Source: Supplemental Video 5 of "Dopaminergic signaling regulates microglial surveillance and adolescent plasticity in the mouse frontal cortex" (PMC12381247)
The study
The authors use two-photon imaging through a chronic cranial window in awake, head-fixed mice to ask how microglia and dopamine axons in frontal cortex (area M2) behave when dopamine signalling is changed.

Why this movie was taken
It is an example from adolescent mice whose dopamine axons were stimulated with light (473 nm, one 10-pulse train per min for 10 min). Cx3cr1-GFP labels microglia (green). ChR2-tdTomato, expressed by virus in Th-Cre dopamine neurons of the ventral tegmental area, labels their axons (magenta); boutons are bright swellings along an axon. Each frame is a 5 µm maximum projection, so overlap of colours is only putative contact. Images are 10 min apart over 90 min, then one at 24 h, so the last step is much longer; follow the printed clock. Whether the 0 min frame precedes stimulation is not stated for this movie. The box marks the authors' region of interest. Scale bar 20 µm.

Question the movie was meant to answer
Do microglial processes meet the dopamine axon, where and when, and does the axon look different over time?

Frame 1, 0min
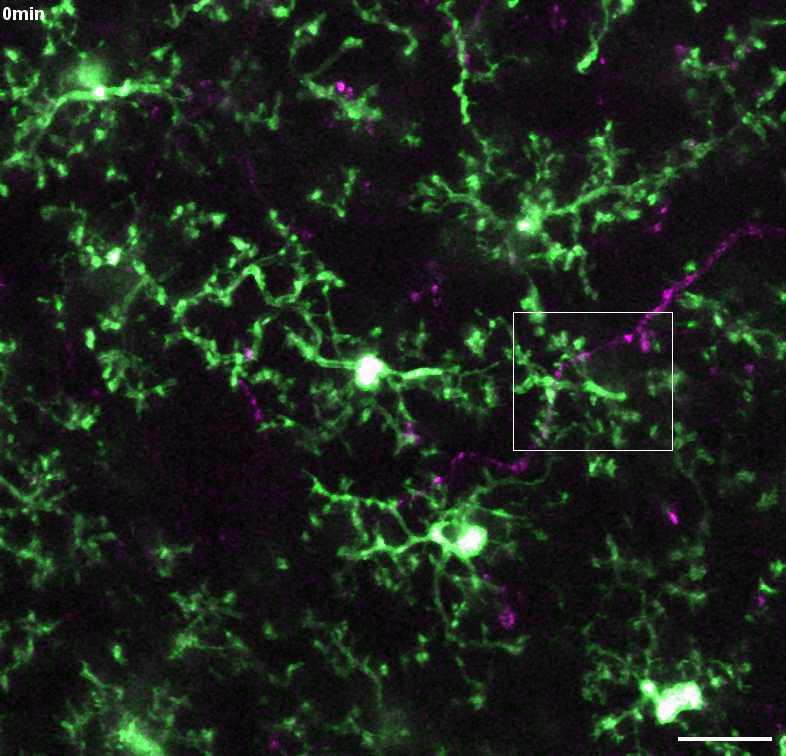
Microglia here share the adolescent frontal cortex with sparse dopamine axons arriving from the ventral tegmental area. Each Cx3cr1-GFP microglion holds a small soma roughly in place and, as known from other in vivo imaging, continually extends and retracts its fine processes, sampling synapses and axons within minutes. The mesocortical axon releases dopamine from boutons strung along its length, and in adolescence this innervation is still being built. Light-driven firing through ChR2 should raise local dopamine release; the experiment asks whether microglial processes then visit the axon, and whether boutons appear or disappear where they do.

At 0 min the microglia look ramified and surveillant: compact somata carry branched arbors that spread through largely separate territories, with no amoeboid cells and no collective convergence on the axon. One ChR2-tdTomato axon runs through the boxed region. Probable boutons mark its approach and entry, and a further bead sits about 10 µm on, just upstream of the bend. The axon is fainter between and beyond these beads as it passes among microglial branches toward a neighbouring microglial soma; the faint stretches may be thin shaft or axon leaving the imaged depth. Processes already overlap the axon at the bend, and a fine twig from the thick microglial trunk there reaches the upstream bead, so putative contact exists from the outset. Because this frame may not precede stimulation, it serves as a starting point rather than a proven unstimulated baseline.

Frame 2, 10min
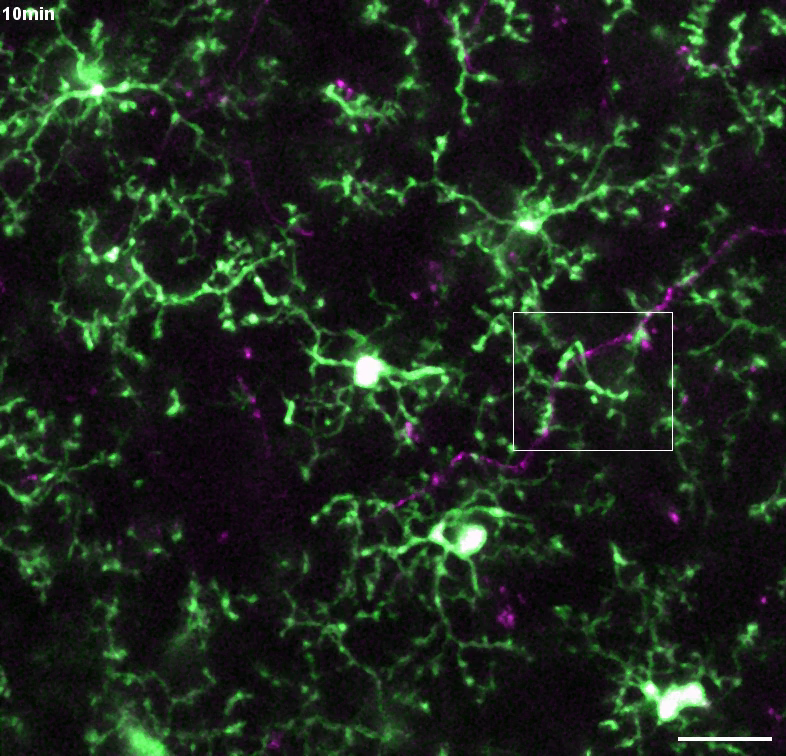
Microglia have reshaped their fine branches within ten minutes while their somata hold position, as expected of surveillance driven by actin-based extension and retraction of tips. Putative contacts with dopamine axons are gained and lost over this interval. Inside the box, a microglial process now forms a hook against the axon's bend, and another overlaps the descending stretch. A further process reaches the bouton-bearing segment where the axon enters the box, which was largely free of microglia at 0 min. Elsewhere, processes have withdrawn from around a bouton-like swelling next to the left-hand arbor, leaving it in place, so contact there did not remove it.

The boxed axon keeps its course. Its extension toward the lower microglion is clearer, but other axon pieces and arbors also sharpen, so a slight depth change is likelier than growth. Released dopamine, or ATP accompanying axonal activity, could bias process tips toward the axon, but ordinary surveillance would also produce these encounters.

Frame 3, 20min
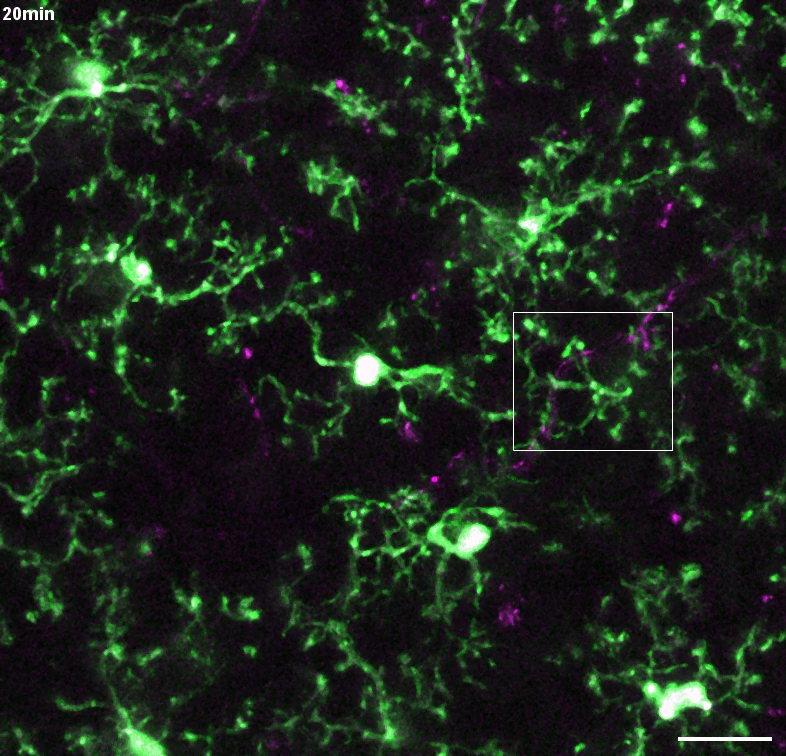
Microglia keep turning over their fine branches while the main somata and thick trunks stay in place, and the contacts made at 10 min prove mostly short-lived. In the box, the hooked process no longer follows the axon's bend as a continuous arc, leaving short, blunt pieces beside it. The processes over the descending stretch and the bouton-bearing entry have largely withdrawn, and ChR2-tdTomato signal remains at both sites. The horizontal process that crosses the axon persists and carries more side branches, so a stable trunk seems to support rapidly changing tips.

The axon now looks faint and broken, but this is weak evidence for damage: it also dims outside the box, where few processes touch it, while a microglial soma at left comes into view, pointing to a shift in depth. That shift could also exaggerate the lost contacts. Brief touch and release fits surveillance, possibly tuned by axonal activity; no collective convergence or engulfment is evident.

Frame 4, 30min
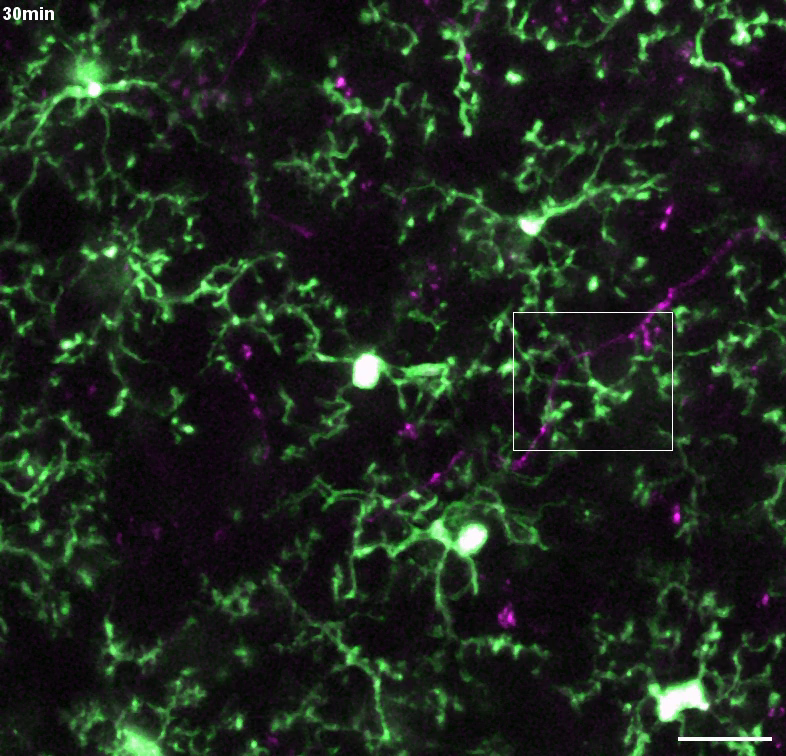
The dopamine axon proves intact: ChR2-tdTomato again runs continuously from its upper approach, around the bend and down out of the box. This confirms that the broken look at 20 min came largely from depth, since the microglial soma that appeared at left has also gone again. The entry bead, the bead just upstream of the bend, the bouton on the descending stretch and the short side branch all remain where they have been since 0 min, so no bouton gain or loss is evident.

Microglia meanwhile keep one putative contact and exchange others. A thin twig from the persistent horizontal trunk still reaches the bead upstream of the bend, as it has in every frame so far, which makes this site less fleeting than its neighbours. The blunt pieces beside the bend have gone, and a thicker cluster of tips now overlaps the descending stretch just above its bouton. Another branch arcs toward the beaded side branch without clearly touching it. A lasting twig beside rapidly changing tips could mark a site held by adhesion or a local cue such as ATP or dopamine, or simply a branch whose path passes the axon. Neighbouring arbors are also remodelling, so axon-directed recruitment remains unproven.

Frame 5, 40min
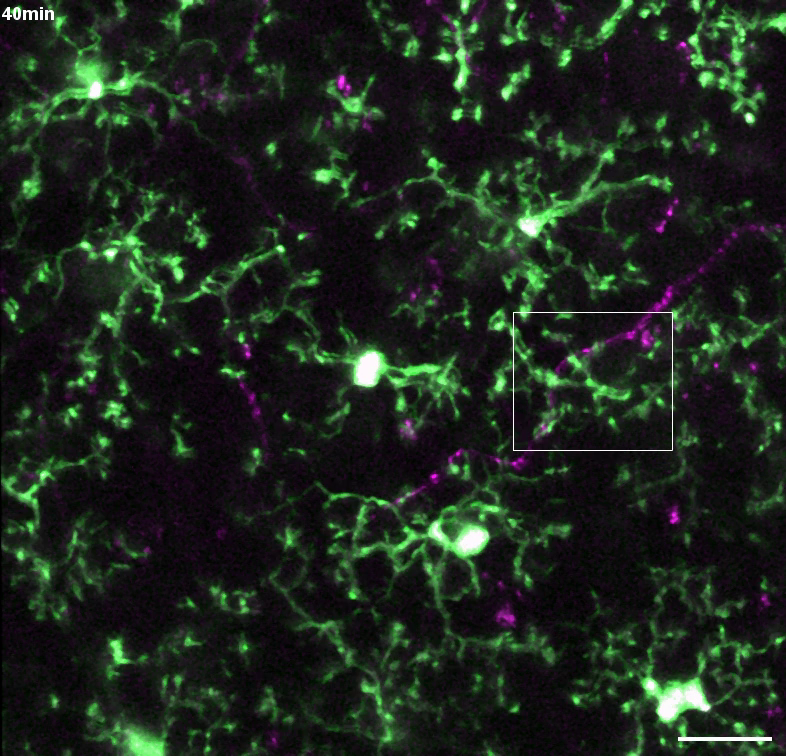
Microglial processes now engage the dopamine axon at several points along the boxed stretch, while their parent somata stay put. The thin twig at the bend has given way to a thicker, blunt-tipped branch just downstream of the bead there. Another fragment overlaps the axon about 2 µm upstream of the bead. Tips also lie against the beaded side branch, and a process now covers the bouton on the descending stretch that was largely exposed at 30 min.

Between the two contacts near the bend, the axon's bead stands out brightly. It is not a new bouton: a tdTomato swelling has held this same place since 0 min, two to three and a half times brighter than the adjoining shaft each time, so its greater prominence now fits better focus, as other beads along the axon's approach stand out too. It is probably an established varicosity, where vesicles and release machinery would gather, and microglial tips are rearranging around it. Activity-dependent signals could be drawing the tips in, but arbors away from this axon are reshaping too. No axon loss or engulfment is evident.

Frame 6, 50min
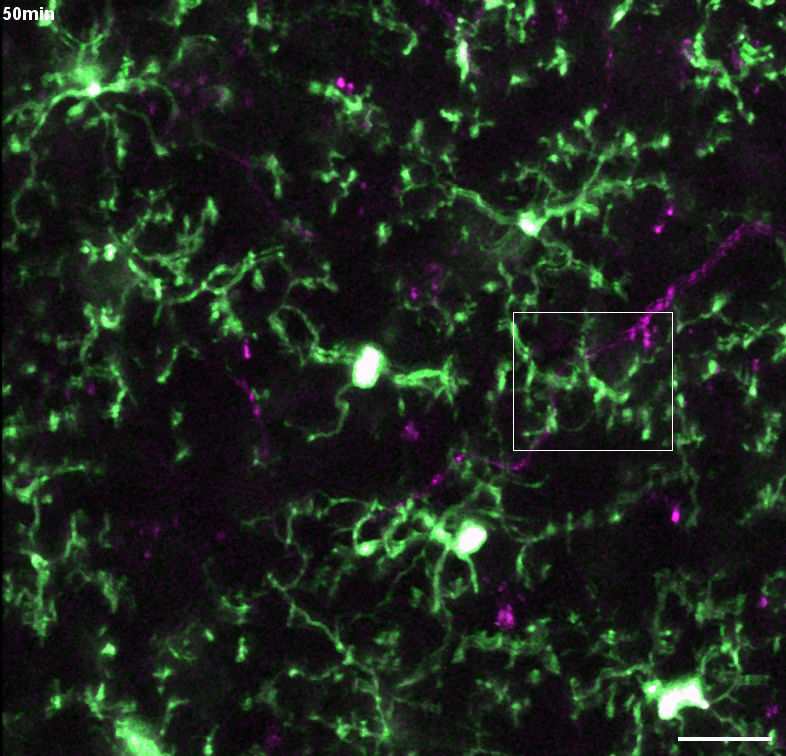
Microglia swap contacts along the dopamine axon again, with somata and main trunks fixed. In the box, a thin process now crosses the axon just before its bend, joining the persistent trunk below and replacing the blunt branch and fragment seen there at 40 min. Tips have withdrawn from the beaded side branch, which remains, so that contact did not remove it. A process still lies against the descending stretch.

The new crossing falls on the bead upstream of the bend. The overlap makes the bead look pale, but its tdTomato signal still peaks there at more than twice the neighbouring shaft, so the varicosity persists beneath the microglial process. The rest of the axon has dimmed through the bend and beyond the box, again probably from depth. Its approach looks doubled, but microglial trunks do too, making motion likelier than axon splitting.

Return to the same bead could reflect a local cue such as ATP or dopamine, or simply a nearby trunk that keeps sending its twig along the same path. The arbor above the box has remodelled as much, arguing against selective recruitment.

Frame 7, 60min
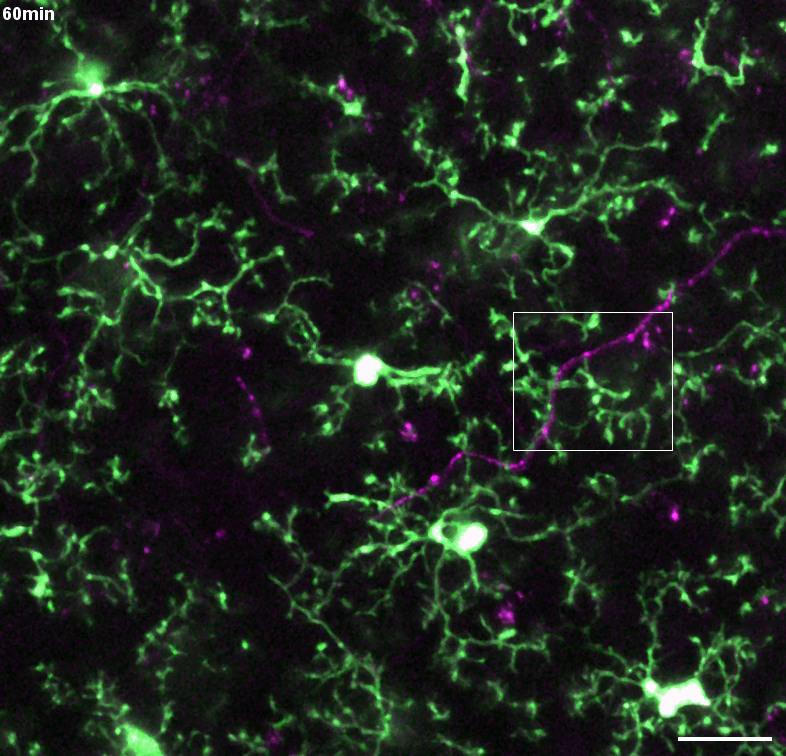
The dopamine axon is continuous and single again, from its approach through the bend to the lower microglion, so its dimness and doubling at 50 min were imaging effects, not injury or splitting. The ChR2-tdTomato bead just upstream of the bend stands out clearly where the microglial process crossed ten minutes ago. It has now kept its place from 0 min through repeated microglial contact, as have the entry bead and the bouton on the descending stretch, which marks all three as stable varicosities.

The crossing process has withdrawn from the far side of the axon, and the thin twig from the persistent trunk again reaches the bead from below. The trunk continues to overlap the axon below the bend, and a new clump of tips wraps part of the approach just outside the box. Contact has therefore not removed this bead; the twig may be sampling local ATP or dopamine, though ordinary surveillance would suffice. Across the field the microglial branches also look finer and longer than at the start, which could mean arbors reaching further, but the sharper view may account for it.

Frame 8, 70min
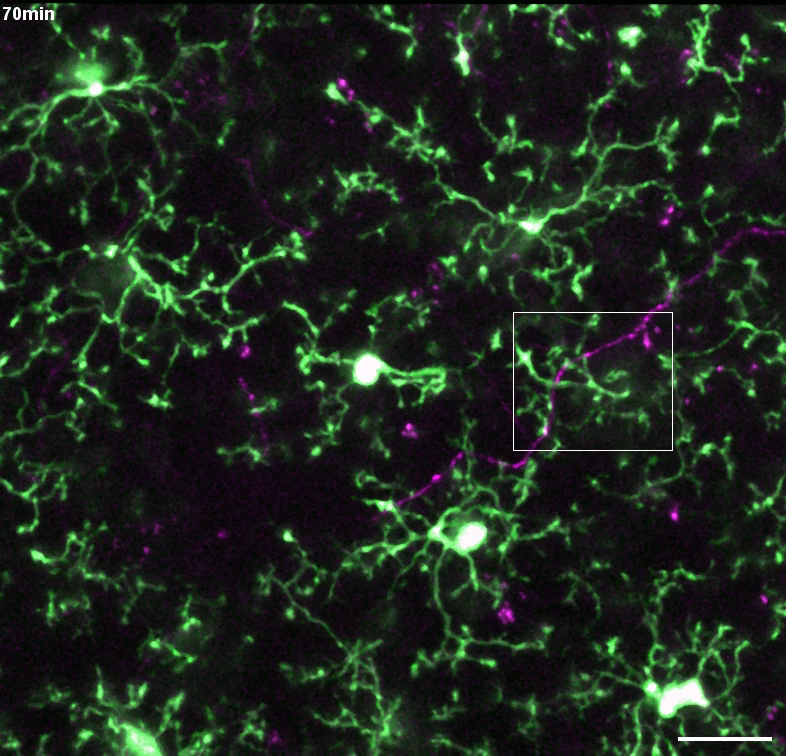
Microglial tips again converge on the boxed bend while the bead there stays put. The bead just upstream of the bend remains at 70 min, where it has been since 0 min, so an hour of putative contact has neither removed it nor visibly moved it. The twig from the persistent trunk still reaches it from below, a second thin process approaches from above, and a new curled tip touches the axon at the bend itself. The trunk now reads as one continuous process across the axon, probably partly from better alignment in depth.

Downstream, microglial signal covers the bouton on the descending stretch, which was more exposed at 60 min, and a fresh clump of tips meets the axon's lower turn outside the box. Tips also still touch the axon's approach. The side-branch beads remain. Repeated contact here may reflect a local cue, but the microglion above the box has remodelled its arbor about as much, and microglial cover of the axon is no greater than at 0 min, so selective attraction is unproven. No engulfment or axon loss is evident.

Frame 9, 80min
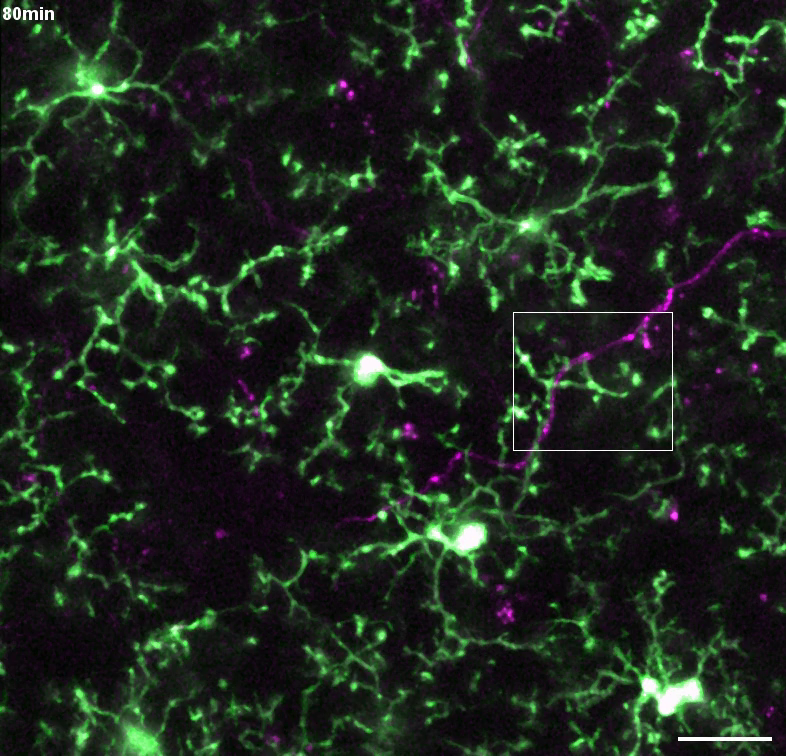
Microglial tips release parts of the boxed dopamine axon while another process runs up alongside it, and somata and main trunks hold. The thin process that came from above is gone, and tips have largely withdrawn from the axon's approach and from directly over the bouton on the descending stretch. ChR2-tdTomato persists at all of these sites. Meanwhile a long, thin microglial process from the direction of the lower microglion now follows the axon for roughly 15 µm, past its lower turn and up the descending stretch, where only separate tips lay at 70 min. This is the most extended parallel apposition so far; growth along the axon or the joining of short pieces in better focus could both produce it. The persistent trunk still crosses below the bend and its twig still reaches the upstream bead, which remains distinct.

At left, a long microglial branch appears to have advanced about 10 µm, and its tip cluster now overlaps the end of a fainter axon. About 1 µm per minute is plausible for actin-driven extension, though depth could contribute. Tips also gather around a beaded axon fragment below. These simultaneous gains and losses fit local, unsynchronised surveillance; dopamine or ATP may bias individual tips, but collective recruitment is not evident.

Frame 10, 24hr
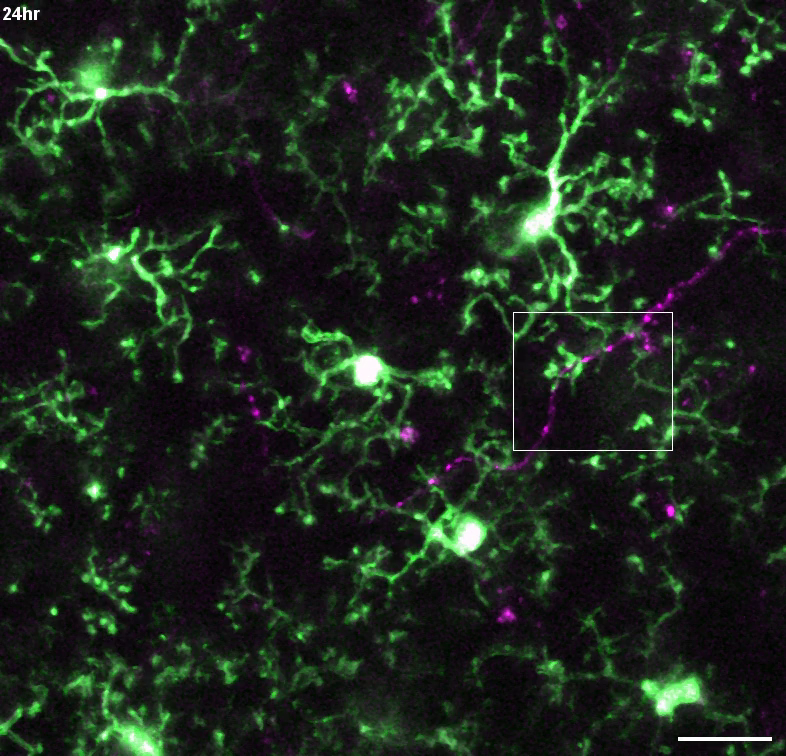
Over a day, microglia rebuild even their thick branches while the dopamine axon keeps its route. The trunk that crossed the boxed axon for 80 minutes is gone, with its twig, replaced by a cluster of tips around the bend, so it was stable only on the scale of the session. The process that ran along the descending stretch has gone too. The microglion above has swapped its sideways trunks for up-and-down ones, though its larger, brighter soma suggests some depth change. The long branch at left has retracted, leaving the faint axon with only a small isolated tip on it.

In the box, the entry bead, the bead upstream of the bend and the descending bouton remain in place. A distinct new bead now sits midway between the first two, about 5 µm from each, on shaft that was smooth or only faintly uneven in every earlier frame. It is about as bright as its neighbours and more than twice the local shaft, whereas those neighbours stood out before and it did not, so focus alone is an unlikely explanation. A microglial tip lies within about 1 µm of it, and a fragment overlapped the axon about 3 µm away at 40 min. This is a strong candidate for a gained bouton, as other work reports that stimulating dopamine neurons in adolescence induces mesofrontal boutons (PMC10575630). A varicosity shifted along the shaft or local shaft thinning remain alternatives, and a role for microglia in forming it is plausible but not shown. No axon loss or engulfment is evident.

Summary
Microglia survey adolescent frontal cortex with motile process tips while their somata hold position. Here they repeatedly touch and release a ChR2-tdTomato dopamine axon whose route and established beads stay intact. At 0 min processes already overlap the axon's bend, and a twig from a thick crossing trunk reaches a bead just upstream of it. By 20 min several contacts made at 10 min have gone, while the trunk stays and its twig, changing in shape, keeps returning to or near the bead until 80 min. At 70 min tips approach the bend from several directions; at 80 min many have withdrawn, but a long process runs beside the axon's descending stretch. The axon's faint or doubled appearance at 20 and 50 min probably reflects depth or motion, since it is continuous again at 30 and 60–70 min. By 24 h the trunk has gone, a tip cluster sits at the bend, and a new bead marks shaft that carried no distinct bead in any earlier frame. Released dopamine or activity-linked ATP could bias the tips, but arbors away from the axon remodel as much, so ordinary surveillance could also explain these contacts.

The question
The movie answers partly. Microglial processes make putative contact with the dopamine axon in every frame, chiefly at the bend, the bead upstream of it and the descending stretch, and also at the entry and side branch; 10, 40, 70 and 80 min show this best, and 24 h shows contact at the bend again. Between about 32% and 52% of the axon's traced length is overlapped at any time, with no steady rise; this is somewhat above the roughly 27% expected for the same path laid elsewhere in the field, but within that comparison's spread. The 5 µm projection cannot prove touching. The axon keeps its route, with no convincing loss or engulfment. The bead near the bend is present from 0 min to 24 h, so it is stable rather than new. The bead that appears between it and the entry only at 24 h is a strong candidate for bouton gain, since its neighbours were visible in earlier frames and it was not distinct. Without a confirmed baseline or an unstimulated control showing axons, the movie cannot attribute it to stimulation or contact.

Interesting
1. Microglial parts change on different timescales: tips turn over within 10 min, the trunk across the axon and its twig at one bead last the 80 min session but not 24 h, and the main somata remain near their sites. Stable trunks may set which axon segments get sampled. Confidence is high for the pattern, low for the role; volumetric tracking with hourly imaging to 24 h would test it.

2. Microglial processes form loops beside the lower soma at 20 and 50 min and beside the central soma at 24 h. They might encircle a neighbouring cell, a vessel or material being engulfed, or be branches overlapping in projection. Confidence is low; z-stacks with vessel, neuronal and lysosomal (CD68) labels would help.

3. A tdTomato-channel clump below the central microglion is overlapped at 0 and 10 min, largely exposed from 20 to 70 min, approached again at 80 min and overlapped at 24 h. It may be a persistent axon varicosity that microglia revisit without removing, or autofluorescence. Confidence is moderate for persistence, low for identity; spectral imaging and later tyrosine hydroxylase and synaptic staining could distinguish these.

